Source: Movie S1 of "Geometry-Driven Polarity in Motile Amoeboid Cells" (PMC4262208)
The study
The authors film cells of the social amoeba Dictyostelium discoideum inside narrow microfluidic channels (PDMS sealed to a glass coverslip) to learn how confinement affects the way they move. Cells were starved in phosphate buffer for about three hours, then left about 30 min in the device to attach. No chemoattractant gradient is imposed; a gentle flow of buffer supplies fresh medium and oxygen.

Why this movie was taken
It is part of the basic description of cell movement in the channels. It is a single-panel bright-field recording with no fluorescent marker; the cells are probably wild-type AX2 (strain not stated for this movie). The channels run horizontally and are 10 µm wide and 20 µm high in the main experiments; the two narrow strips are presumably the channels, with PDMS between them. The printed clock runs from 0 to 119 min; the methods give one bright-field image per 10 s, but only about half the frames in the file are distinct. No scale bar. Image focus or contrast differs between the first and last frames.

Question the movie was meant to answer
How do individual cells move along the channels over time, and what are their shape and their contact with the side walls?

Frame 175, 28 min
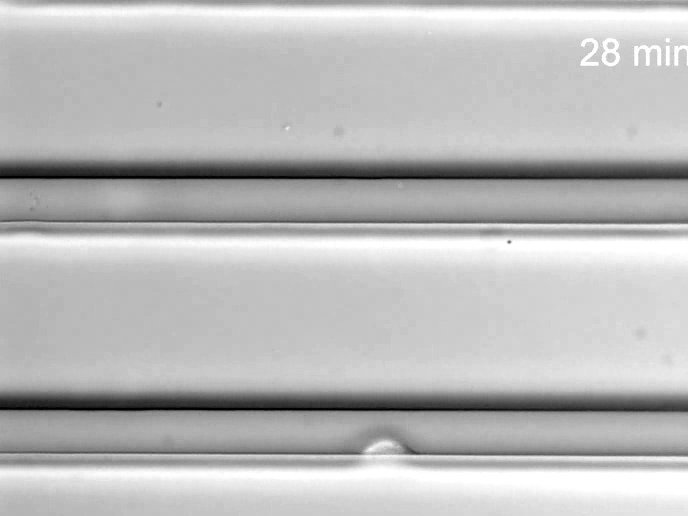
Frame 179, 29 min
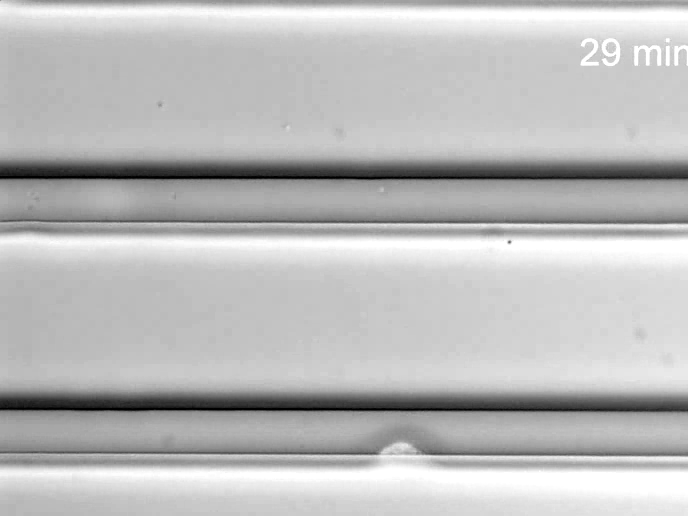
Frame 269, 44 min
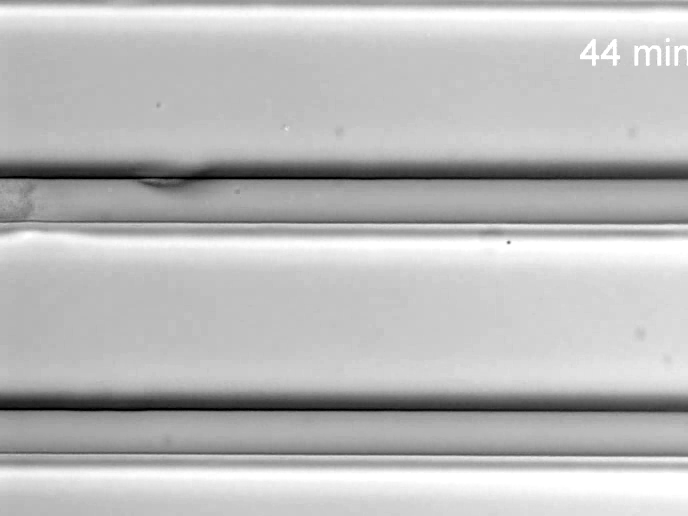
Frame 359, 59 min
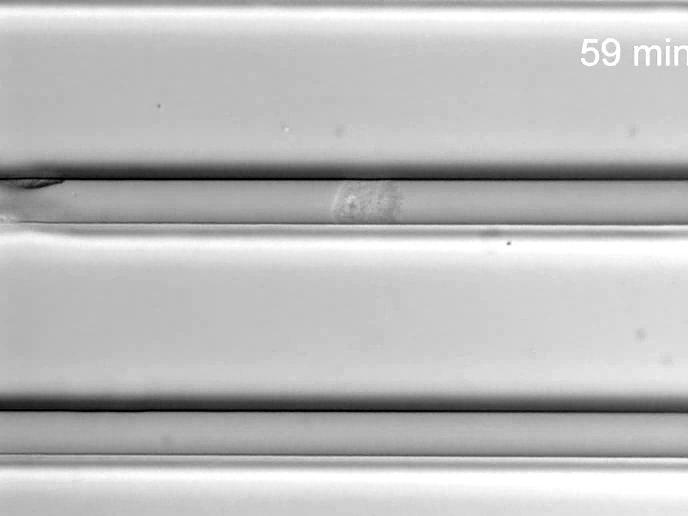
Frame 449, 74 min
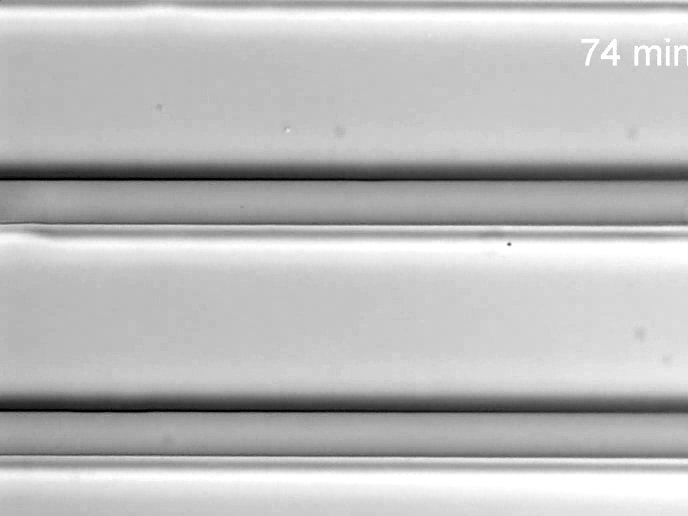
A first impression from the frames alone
An overtaken cell drops its front and turns back, although it was reached from behind. Seen: the wall cell creeps forward ahead of a faster bridging cell moving the same way. When the bridging cell overlaps it at about 48-49 min, its thin front collapses by 9-10 µm in about 20 s and it retreats. Inference: simple contact inhibition should drive a cell away from the contact, so a cell touched at its rear should continue forward. This one reverses toward the side the other cell came from. Possible causes are contact across its whole flank, deformation of its front by the passing cell, sensing of the passing cell's rear, or coincidence. The head-on meeting at 98-101 min produces no such reversal, so the outcome may depend on contact geometry.

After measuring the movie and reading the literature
Overtaken amoeba had begun turning before being touched
An amoeba on a channel wall really does lose its front and turn back as a faster cell passes it, but its rear had begun growing the other way before visible contact, and a similar cell touched from behind in another movie lost its rear instead and went on forward, so contact from behind does not dictate the turn.

Two tests come first because they limit the claim. Fast loss of an end by a cleanly isolated cell was not found: one S3 cell followed for about 42 min never lost more than 23 px in 24 s. And contact outside the focal plane cannot be tested in a channel 20 um high.

The event is real, once. An amoeba on one side wall creeps right; a cell spanning both walls comes up behind. The wall cell's right tip stands at 249-244 px in frames 293-297 and at 191 px in frame 299: about 12 um lost in one 20 s interval. The wall is steady and the outline stays that of one cell.

The order does not fit a reversal caused by rear contact. The cell's left end, its former rear, is furthest right at frames 281-283 and then moves left while the other cell is still about 16 um away; visible contact comes at 293-295, after about 5 um of leftward growth. The cell is by then stretched from 17 to 25 um between two fronts. The tip that lets go is about 18 um from the passing cell.

Against this, the left end doubled its speed for a minute starting at contact, and the collapse followed 20-60 s later. My first report called the speed constant; that was wrong. Contact may have hastened the outcome. Frames 285-291 are also less sharp.

S2 holds a near twin. A one-wall cell met from behind first extends its rear toward the newcomer, stretches to about 38 um, and then drops the touched end and continues forward. So of 2 one-wall cells met from behind, one reversed and one went on; a wall-to-wall cell overtaken in S3 stayed in place. Another stretched S2 cell lost one end by about 9 um in 20 s, with no overlap but a neighbour 1-2 um away. What recurs is stretching and release, not turning toward the contact. That tension drives the release is inferred.

The paper shows the overtaking cell (Fig. 1B), says random walkers often change direction (Fig. 1D), and analyses the incoming cell in a front-first collision (Fig. S3). Appendix S1 has no collision analysis. Stretch, stall and late retraction of a losing front is known in neutrophil-like cells at channel forks (PMC10150694).

Verdict: observation confirmed (1 of 1). A reversal caused by contact from behind is not supported. It is most likely an ordinary front contest, perhaps tipped by contact. That near ends grow toward an approaching cell (2 of 2) is the one lead, without an isolated-cell baseline.

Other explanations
1. Contact hastens or selects the loser in a contest already begun (squeezing, peeling, flank signal). For: S1 timing and the speed-up at contact; no cleanly isolated fast collapse. Against: tip untouched and 18 um away; in S2 the release came minutes after contact and at the touched end. About 35% as a contributor; compatible with the main reading.
2. Rear contact causes the whole reversal (first reader). Against: rear turns first; S2 twin goes forward, S3 cell stays. Unseen earlier contact by a thin or out-of-plane protrusion cannot be excluded. About 12%.
3. Attraction at a distance toward the approaching cell (e.g. secreted cAMP; untested). For: the near end extended toward the approaching cell in 2 of 2 one-wall encounters. Against: S1 cell keeps going left after the other has gone right; S2 cell leaves; n=2, no matched isolated rate; S2's early frames are partly out of focus. About 15%.
4. Flow or pressure from the plugging cell: a push from the left should drive it right. About 5%.
5. Two overlapping wall cells or focus artefact: one continuous outline, fixed wall. About 3%.
Rivals 1 and 3 can act together with the main reading, so figures do not sum to 100.

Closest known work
Nearest: PMC10150694 (opened): HL60 cells with competing fronts at a channel fork stretch; the loser slows, stalls and then retracts late in a committed way; the authors favour mechanical coupling. Same sequence; differs in cell type and obstacle. Left as new: only one Dictyostelium example in a straight channel, with opposed fronts and a cell passing.
PMC4262208 (opened; source): front-first collision reverses a walker, or it passes; overtaken cell not analysed.
PMC7213982 (opened): Dictyostelium contact following, tail to front; open surface, non-chemotactic mutant.
PMC5161303 (opened): model of reversal, sticking, walk-past and chaining; separates front-only from any-contact repolarisation; neural crest.
PMC3773336 (opened): 1D collision assay; neural crest.
PMC7849737 (opened): Dictyostelium in channels under a gradient; no collisions in passages found.
PMC4900667 (abstract only): tension limits secondary fronts in neutrophils.
PMC7568237 (Dictyostelium at channel forks, seen only in a reference list): not available.

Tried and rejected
- My first claim that the rear moved at the same speed before and after contact: wrong as stated; averaging hid a speed-up at contact.
- Low-threshold search for a thin leading protrusion of the bridging cell: failed, it locks onto the wall cell's own edge, so it gives no evidence either way.
- Automatic edges in S2 bottom channel: unusable, locked to the crop limit; S2 positions were read by hand from a check.
- S2 58 px 'retraction' at frame 281: tracking error.
- Wall drift and two overlapping cells. Repeated frames in the event: none.
- Head-on comparison at 98-105 min: the wall cell stalls near x=250-330 and is out of focus, so 'no reversal' is weak.
- The cell's history before frame 250 is too blurred to count as a spontaneous reversal.

